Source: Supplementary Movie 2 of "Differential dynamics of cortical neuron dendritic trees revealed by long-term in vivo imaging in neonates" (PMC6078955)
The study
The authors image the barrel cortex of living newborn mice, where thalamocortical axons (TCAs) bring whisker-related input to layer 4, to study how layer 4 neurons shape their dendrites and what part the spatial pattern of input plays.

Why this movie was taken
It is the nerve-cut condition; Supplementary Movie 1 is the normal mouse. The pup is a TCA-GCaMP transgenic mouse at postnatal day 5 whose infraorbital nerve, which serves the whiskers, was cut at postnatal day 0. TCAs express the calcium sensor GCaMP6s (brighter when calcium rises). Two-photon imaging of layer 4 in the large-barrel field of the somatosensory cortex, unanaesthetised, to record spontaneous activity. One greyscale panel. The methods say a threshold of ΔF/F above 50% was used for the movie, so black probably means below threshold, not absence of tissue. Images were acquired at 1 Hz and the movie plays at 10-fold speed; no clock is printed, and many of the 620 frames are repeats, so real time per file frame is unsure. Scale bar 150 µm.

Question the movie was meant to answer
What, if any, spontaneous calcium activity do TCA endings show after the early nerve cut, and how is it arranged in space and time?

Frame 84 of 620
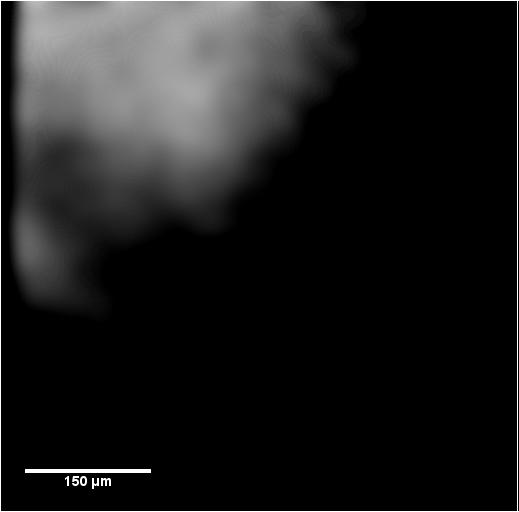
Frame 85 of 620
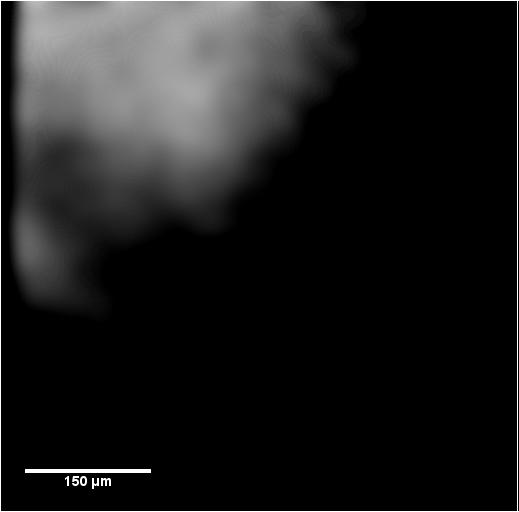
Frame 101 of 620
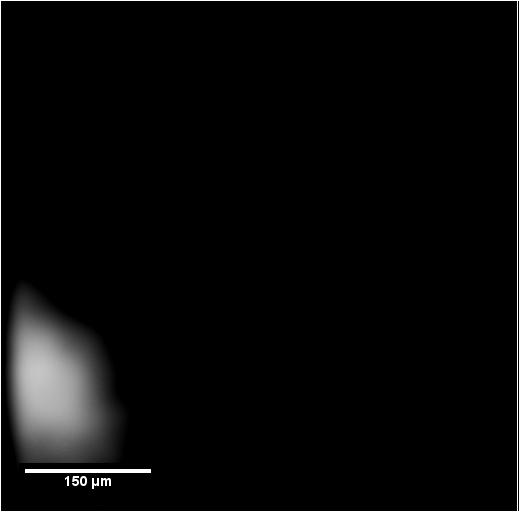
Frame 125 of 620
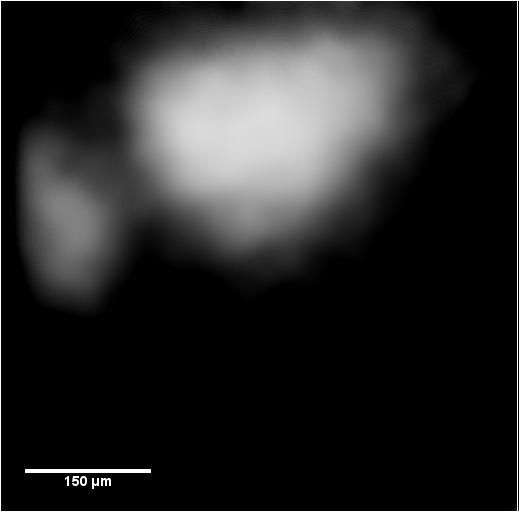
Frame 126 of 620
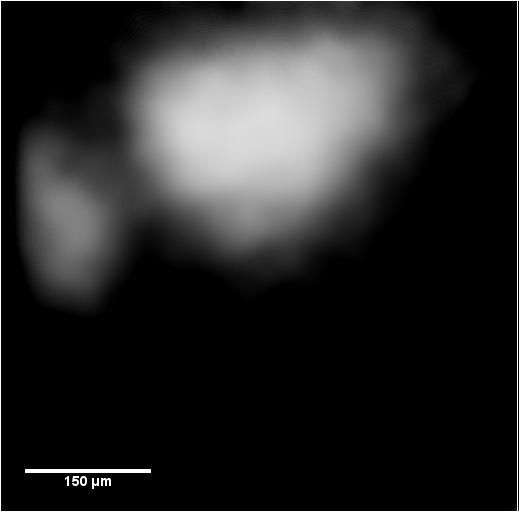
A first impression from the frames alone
Two neighbouring margin groups take turns and share a recurring border. The notes stress shifting boundaries, but along this margin the same border returns in many separate bursts, roughly 330-370 µm below the upper edge. The upper group fires without the lower one at 80, 84 (weakly), 123, 125, 132, 171 and 172, each time ending near that level. The lower group fires without much of the upper one at 75, 101, 145, 195 and 197, starting near the same level. The pocket that stays dark at 75, and the notch at 195, belong to tissue that fires alone or intensely at other times, so it is not dead or unlabelled. Inference: two thalamocortical units may survive the nerve cut with separate, perhaps competing, drive, or a border with a differently innervated representation may cross here. The width is cut off by the field edge, and the notes report rare near-whole-field events that should recruit both.

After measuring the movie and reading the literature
One fixed activity border after whisker-nerve cut
In one newborn mouse whose whisker nerve was cut at birth, two neighbouring patches of thalamic input at the edge of the imaged cortex fired separately in 29 of 39 bursts, with a border that kept its place through the recording, but they did not take turns more than chance predicts.

What could not be tested comes first: the raw signal, tissue staining, sensory stimulation, completeness of the nerve cut, and a second nerve-cut movie. The result is one border in one pup.

The paper says that a whisker-nerve cut at birth turns barrel-by-barrel activity into large zones with variable borders. Most of this movie agrees: points 90 px (107 µm) apart usually fire together (median r 0.885). The left margin is an exception. Of 39 bursts there, 13 stay above a border, 16 stay below it and 10 light both sides. Correlation over 90 px across it is 0.37, lowest of 401 vertical pairs. The dip passes a field-wide surrogate test over all columns (p=0.001), and resampling bursts puts the border at 299 px, range 283-313, or 356 µm below the top. It holds in both halves, so beyond the frames the first reader saw. The main edge falls near it in 36 of 66 images; it lies elsewhere in 30.

A shadow is unlikely: in none of 10 joint images is the border strip dimmer than both sides, and its brightness and occupancy match its flanks. The same fact says there is no silent gap between the units, unlike many normal barrels.

'Taking turns' fails. Joint firing is above chance (10 images, 3.9 expected), side changes are as shuffled (18 of 35), and no burst hands over from one side to the other. Also against a strict border: minimum r alone is not unusual (p=0.11), and 6 of 19 very large images light both sides, with 9 upper only, 2 lower only and 2 neither. The border weakens inward at x70-110. I read this as mostly separate drive with some shared input, which is inference.

The paper partly shows it. Fig 6f has one notched event, and Fig 6g has bright patches there without a clean line. By my estimate the ROI grid of Fig 6h misses this margin, so the statement that no zones exist was probably not tested here. Supp Fig 6d,e show bands of frequent boundaries in two other pups, a lead only. Figs 5 and 7 do not show it.

What the units are stays open: a coarse remnant of the whisker map, the edge of another or invading representation (jaw and body inputs enter whisker thalamus after later cuts, PMC5378058), or an incomplete cut. Raw traces from ROIs on this margin, then VGluT2 staining and face and body stimulation in the same pup, would decide.

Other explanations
1. Competition or alternation. For: one-sided bursts. Against: joint firing above chance, 18 of 35 switches as shuffled, no lag. About 5%.
2. Chance placement of blobs. For: minimum r alone p=0.11; the margin was noticed before testing. Against: contrast p=0.001 over all columns, stable in halves. About 7%.
3. Shadow, dead tissue, display or frame-edge artefact. Against: border strip dimmer than both sides in 0 of 10 joint images; its occupancy (0.146 at y300) and maximum (236 of 255) match its flanks. Remaining: thresholded, smoothed display and truncation by the field edge; registration offsets cannot be read from the file. About 3-5%.
4. Border with a non-whisker or invaded representation. For: after nerve cut in older mice, jaw and body inputs enter whisker thalamus (PMC5378058). Against: no test here. About 35%; an identity for the units, compatible with the border.
5. Incomplete cut sparing whisker input. Not excluded; this pup's histology is not shown. About 10-15%, also an identity.

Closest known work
Nearest: PMC6078955 (source, opened). Same movie, one matching event and a boundary heat map; says borders vary and finds no zones. Left as new: a count and test of one stationary border at a margin its ROI grid probably missed.
PMC11140076 (opened, passages): review from the same group; patchwork survives a nerve cut done later; no residual border after P0 cut in the passages read.
PMC5378058 (opened, passages): jaw and body inputs invade whisker thalamus after nerve cut at older ages; a possible mechanism, no neonatal cortical activity.
PMC9522796 (opened, passages): trigeminal ganglion is spontaneously active; a possible drive, no cortical border.
PMC5296753 (not opened, search opening only): prenatal thalamic waves and area size.
Mizuno 2018 and Nakazawa 2020, cited there, were not opened, so absence in print is not proven.

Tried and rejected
Alternation or competition: rejected. Static shadow: rejected, 0 of 10 joint images dim at the border. Within-active-frame correlation of -0.31: not used, selecting active frames biases it negative. Full-width edge counts per level: too weak, 0-5 images. Clustering into 4 groups puts a border near y310, but split-half agreement is only 0.43 and just 0.21 in the normal movie with real barrels, so the test fails its positive control. Left edge map of a check: uninformative scaling. Neighbouring strip x70-110: minimum r only 0.61, p=0.018, so the border weakens inward. Borders at y330-340 on the right: p=0.08-0.12, not claimed.

